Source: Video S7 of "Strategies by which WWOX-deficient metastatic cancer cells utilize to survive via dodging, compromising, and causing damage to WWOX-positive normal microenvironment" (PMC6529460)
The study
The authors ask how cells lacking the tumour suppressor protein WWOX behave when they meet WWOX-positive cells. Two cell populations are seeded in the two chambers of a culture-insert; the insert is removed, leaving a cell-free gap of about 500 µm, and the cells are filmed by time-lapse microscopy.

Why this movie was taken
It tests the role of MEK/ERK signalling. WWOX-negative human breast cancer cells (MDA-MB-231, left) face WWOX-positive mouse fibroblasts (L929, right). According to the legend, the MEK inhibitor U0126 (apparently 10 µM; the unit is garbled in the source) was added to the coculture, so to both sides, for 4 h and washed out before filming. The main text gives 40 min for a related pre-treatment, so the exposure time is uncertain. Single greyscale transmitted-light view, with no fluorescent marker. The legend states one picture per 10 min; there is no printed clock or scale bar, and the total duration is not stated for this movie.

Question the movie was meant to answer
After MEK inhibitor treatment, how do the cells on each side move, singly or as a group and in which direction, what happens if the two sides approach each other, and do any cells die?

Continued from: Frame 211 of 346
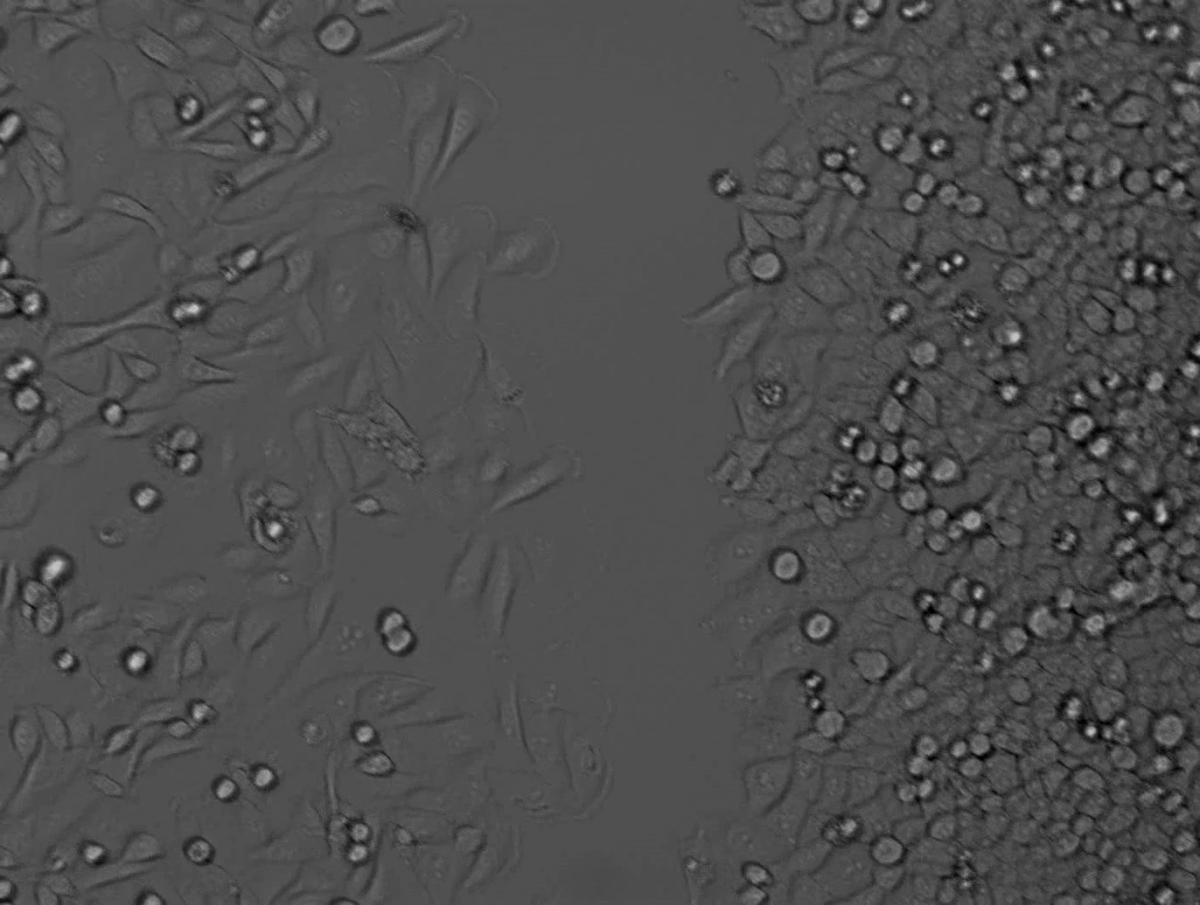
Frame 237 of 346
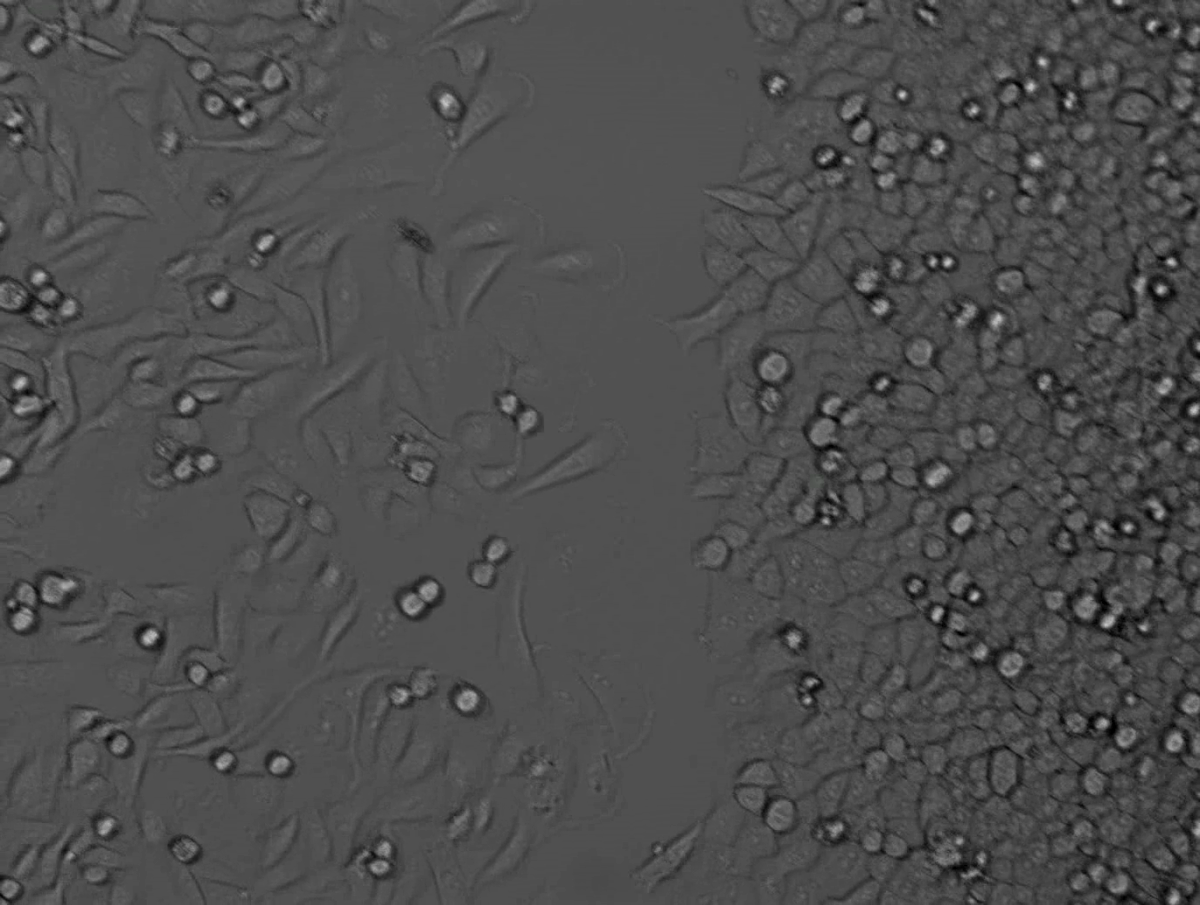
The gap keeps closing, more slowly on average than before, still mostly through the cancer cells, while division renews both fronts. Over about 260 minutes three MDA-MB-231 leaders carry their crescent lamellae roughly 35–55 µm forward, the margin as a whole gaining nearer 20 µm; the fibroblast edge gains about 15 µm while keeping contact with cells behind. About 50–60 µm separates the closest cells, and neither side retracts or turns away.

Migrating cancer cells pause only briefly to divide. One at the margin becomes a round pair that respreads within about 40 minutes; its neighbour then rounds and splits, as does a spindle lower down. The granular cancer cell retracts and turns lumpy, from injury or division beneath debris. The tight pair behind the margin stays unspread.

At least three round fibroblasts near the edge split and their daughters flatten, supporting completed mitosis. The long-rounded cell ends differently: after about 27 hours it abruptly breaks into lumps, then shrinks to a compact remnant, favouring death after arrest or failed attachment, and before contact. The fibroblast that reattached in the gap becomes a spindle, confirming it is viable.

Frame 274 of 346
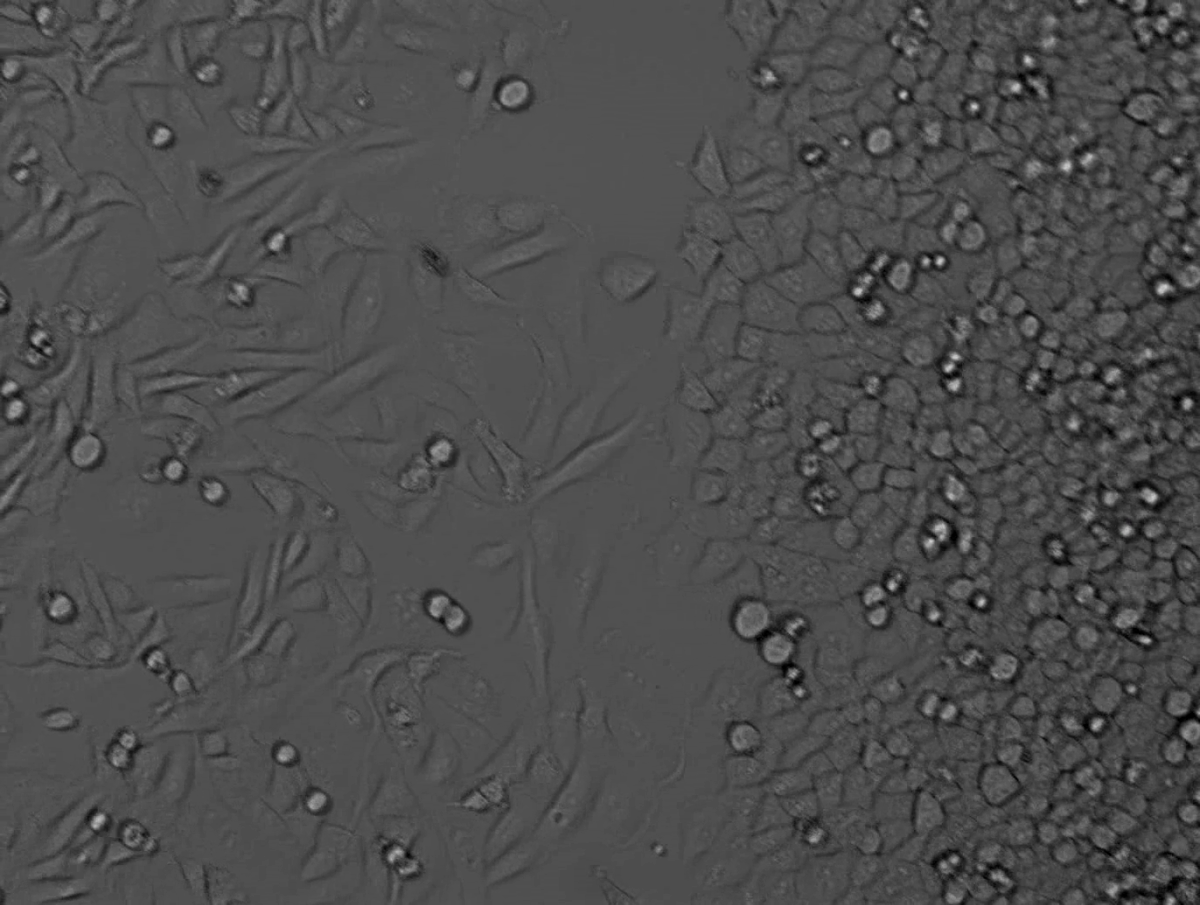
The two populations are now within reach of each other: along the middle and lower front, only about 15–30 µm separates them after 370 minutes, although the upper gap stays much wider. MDA-MB-231 leaders still arrive as separate cells. The upper leader extends a thin process whose tip seems to touch the fibroblast edge for most of an hour, then within about 10 minutes shortens into a compact polygon. This could be contact-triggered retraction or early mitotic rounding; one cell cannot settle it. Elsewhere neither side backs away, and fibroblasts gain only about 10–20 µm.

Division continues. A cancer edge cell rounds, splits and respreads within about two hours; another above has just rounded. Round edge fibroblasts divide and flatten, and two more round up at the lower edge. The granular cancer cell respreads before a rounded cell appears there, favouring debris on viable cells.

A fibroblast deeper in the layer turns lumpy, possibly apoptotic, but away from cancer cells. The reattached spindle stretches into a very thin, flat process over about three hours and slips out of view; the small body left nearby was beside it beforehand, so there is no sign that it died.

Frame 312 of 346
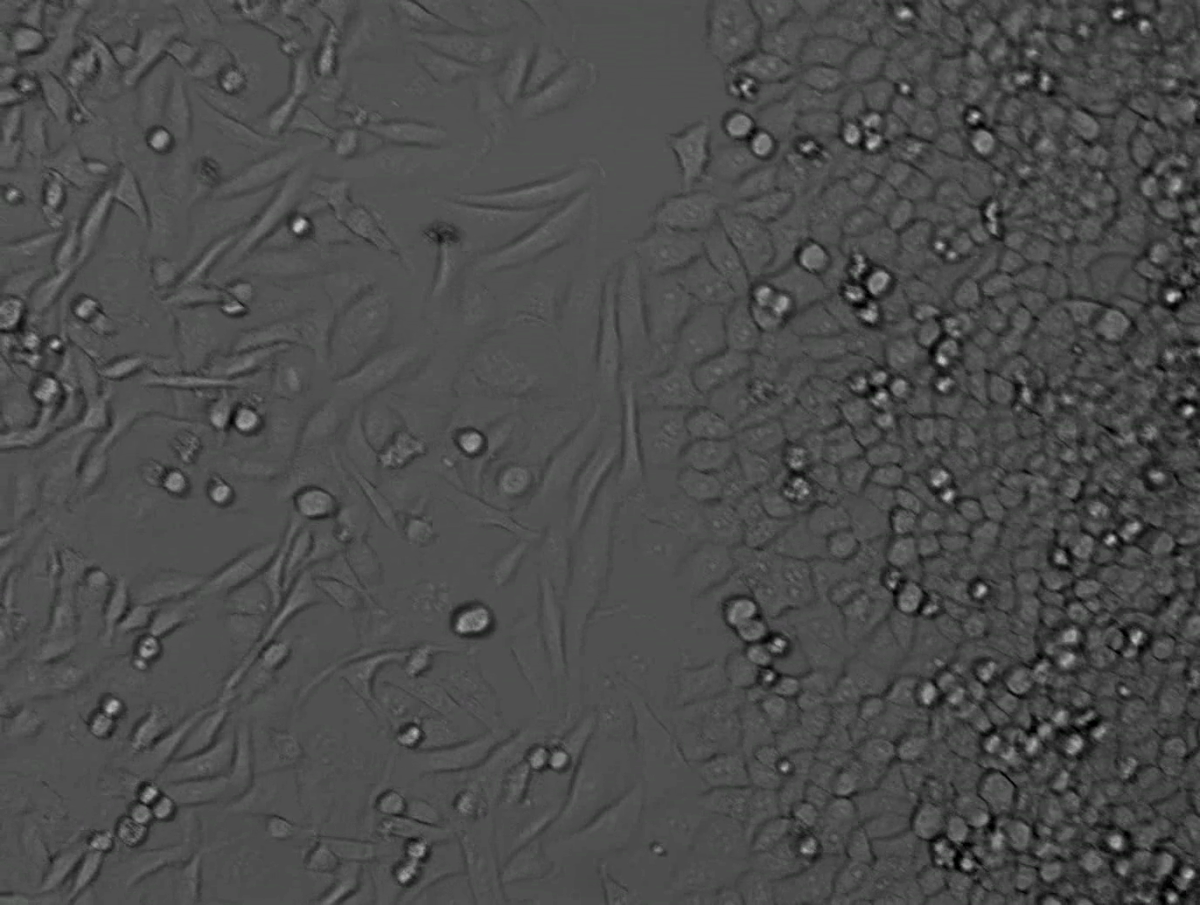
The populations now meet, or nearly meet, along the middle of the front after about 380 minutes, and the cancer cells there line up beside the fibroblasts instead of invading them. The compact MDA-MB-231 leader becomes two round cells within about 60 minutes and both respread, so its shortening was early mitotic rounding, not contact-triggered retraction. A lower leader also rounds, splits and flattens. Spindles then lie lengthwise along the fibroblast edge, as contact inhibition of locomotion could produce, although spindles crowded into a narrow gap might also align this way. The thin margins hide whether membranes touch. Neither side visibly retreats, and the upper gap stays open.

The fibroblast edge gains roughly 15–30 µm in places, still as a connected layer. One lower edge cell divides and flattens; a large round one gives smaller cells that remain round. Another rounds, then becomes three-lobed, from abnormal division or blebbing. Lumpy fibroblasts persist mainly behind the edge, so no death is clearly tied to contact. The tight cancer pair stays unspread.

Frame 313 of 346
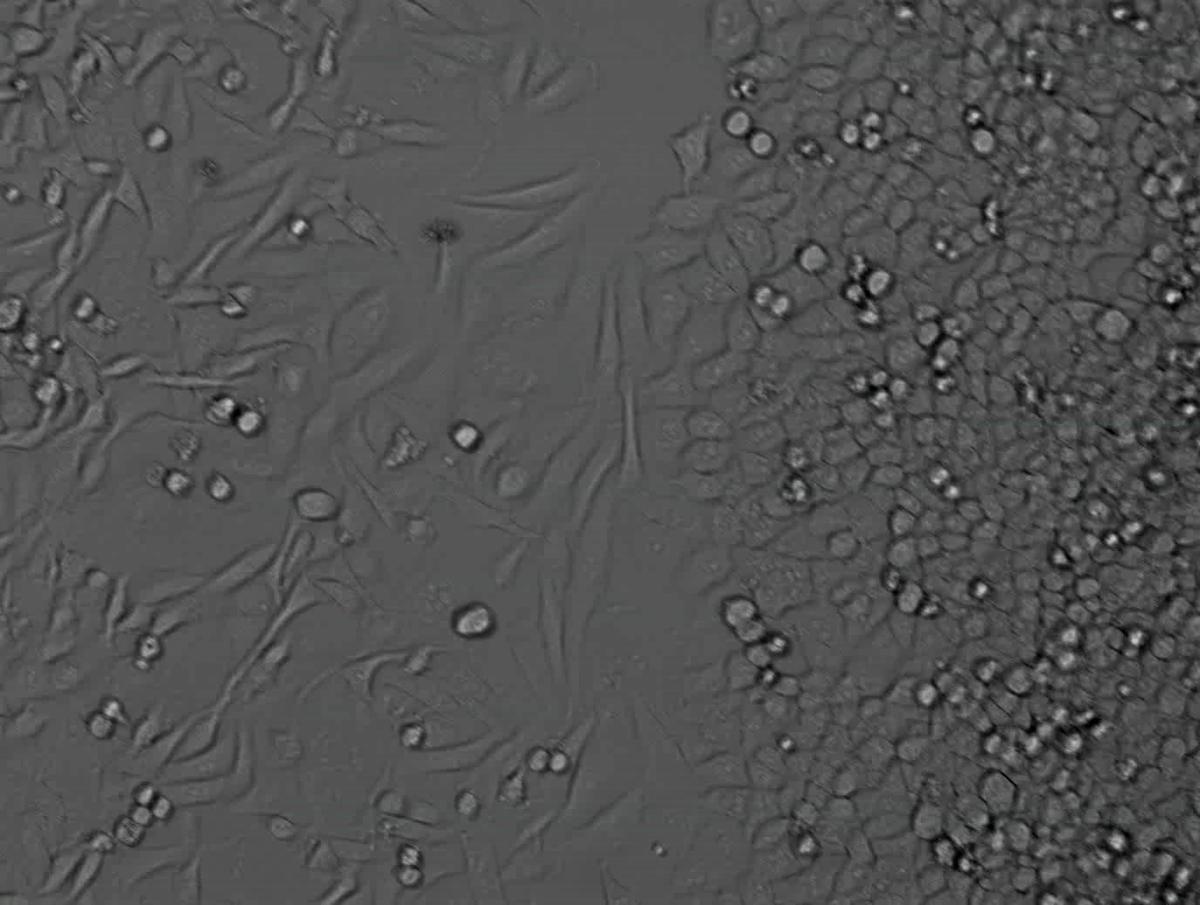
Over these 10 minutes the meeting zone holds steady. The spindle-shaped MDA-MB-231 cells still lie lengthwise beside the fibroblast edge, and neither population retracts, crosses into the other or clearly advances. Alignment at the front therefore lasts at least this long, but so short an interval cannot separate contact inhibition of locomotion from simple crowding. The thin lamellae look fainter, probably because focus shifted slightly, so I would not read that as retraction.

The clearest change is at the fibroblast edge, where the three-lobed cell now appears as two smooth, similar-sized round bodies. This favours an ordinary two-way division with a transient bleb at cytokinesis, when cortical actomyosin tension is high, and weakens my abnormal-division reading; spreading of both daughters would confirm it. The other round cells on both sides, including the recent cancer pair lower down, have not yet flattened, and no new death is evident at the contact zone.

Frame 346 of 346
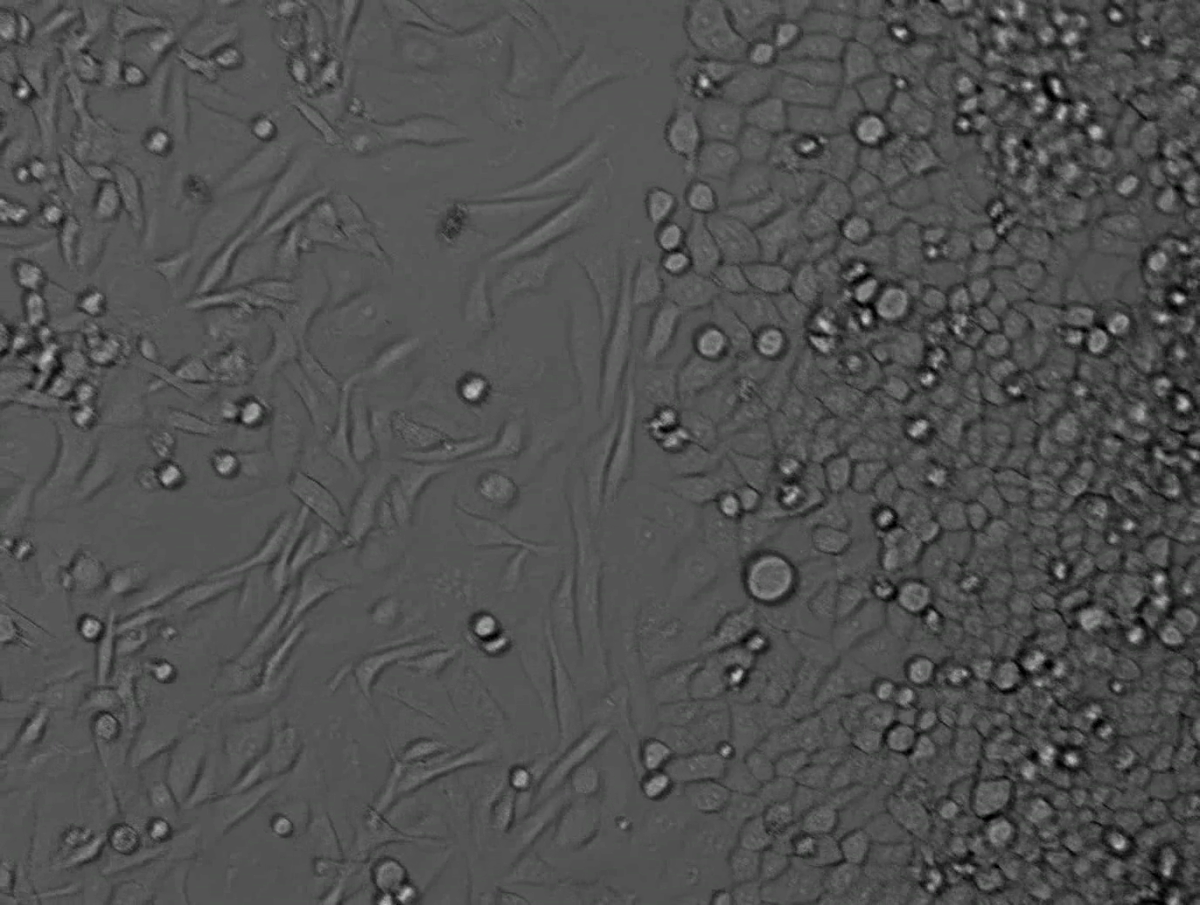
The meeting zone becomes a lasting boundary: over about 330 minutes, MDA-MB-231 spindles stay lengthwise beside the fibroblasts, with neither visible mixing nor mass retreat. The leading cancer cells' net forward drift has almost stopped, at under 1 µm/h, though they keep sliding along the border. This favours contact inhibition of locomotion, but crowding and hidden membrane contacts leave it unproven. Along the lower border very thin, flat cells fill the space between spindles and polygonal fibroblasts; without a label their origin is unknown, so limited intermixing cannot be excluded. The upper gap remains open, about 40 µm wide.

The fibroblasts mainly renew their edge. Several round up along its upper part, and some split and begin to respread. A broad, granular fibroblast abruptly becomes a giant sphere within about 30 minutes, perhaps a polyploid cell entering mitosis. The formerly three-lobed cell's two bodies lose their round form, supporting ordinary division. Two rounded cancer bodies behind the margin remain unspread.

Beside the cancer spindles, an edge fibroblast stays round for over an hour, then turns lumpy and remains so for another hour. Apoptosis or prolonged blebbing after mitosis could explain this; similar changes happened long before the populations met, so contact-induced death is not established.

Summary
Losing neighbours at the insert edge left both populations free to protrude, adhere and crawl, but they closed the gap differently. L929 fibroblasts crept forward from the start as a connected layer, at about 3–4 µm/h, with divisions renewing the edge. WWOX-negative MDA-MB-231 cells gained nothing for the first 1–2 h, then from about 4–7 h advanced at roughly 6 µm/h as a loose but broad front: cells stayed separate behind their own crescent lamellae, and the foremost place changed hands, yet most shared a heading into the gap. Cells paused to divide and usually respread within an hour or so. The gap, taken as 500 µm initially, averaged about 290 µm at 22 h, 140 µm at 35 h and 110 µm at 39 h; closest cells were about 250, 100 and 50–60 µm apart, and 15–30 µm along the middle and lower front by 45 h. Cancer cells covered just over 60% of the closed distance. From about 52 h, cancer spindles lay lengthwise beside the fibroblasts, their forward drift almost stopped, and this boundary persisted to 57.5 h without visible mixing or mass retreat; the upper gap stayed open. ERK recovery after washout could have supported migration and cycling, but ERK was not measured.

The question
Largely answered for movement. Cancer cells moved as individuals with a common direction, a loose collective advance rather than a sheet: in the leading zone about three-quarters to nine-tenths of the motion was toward the fibroblasts (frames 23–237), with some steering along the gap. Fibroblasts moved toward them more slowly as a connected layer. Neither side turned back as a group. In the untreated coculture movie from the same study, leading cancer cells wander with little net advance and fibroblasts supply most of the closure, so the directed advance here fits a loss of repulsion; that culture was sparser, so the comparison is limited. In another system, ERK knockdown disrupts repulsion of fibrosarcoma cells from epithelial cells (PMC6589087), which makes a MEK/ERK role plausible. At the end the populations abut and cancer cells line up along the border (frames 312–346); true contact and limited mixing among thin cells cannot be resolved without labels. Several fibroblasts and a few cancer cells probably died, beginning while hundreds of micrometres apart (for example frame 63). Some bright lumps lay on viable, dividing cells, so not every lump is a death, and a lumpy border fibroblast in frame 346 does not establish contact-induced killing.

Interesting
1. Cancer cells change from broad, crescent-edged forms to narrow spindles late in the movie, both at the boundary and well behind it (frames 211, 346). Contact alone therefore seems insufficient; density, secreted signals or ERK recovery could contribute. Confidence is moderate for the change, low for the cause. An ERK biosensor, conditioned medium and cancer cells cultured alone would help separate these.

2. Unusually large cells round up on both sides. One cancer cell becomes three-lobed and breaks within 10 minutes into several bodies (frames 73–85), another gives about three bodies (frame 134), and a giant fibroblast sphere appears in frame 346. Polyploid, multipolar mitosis is plausible, but fragmentation remains possible; confidence is moderate for the first case, low for the others. H2B and tubulin reporters with ploidy measurement could test it.

3. Some fibroblasts stay round far longer than normal mitosis. One stays so for over nine hours (frames 1–58) and another for about 27 h (frames 52–216); each then breaks abruptly into lumps, while neighbours divide within an hour or two. Mitotic arrest ending in death is possible, as death and slippage compete in drug-arrested cells (PMC3006339), but so is failed attachment. Confidence is high for persistence and break-up, low for cause. Cyclin B, annexin V and caspase reporters, with and without U0126, could distinguish them.

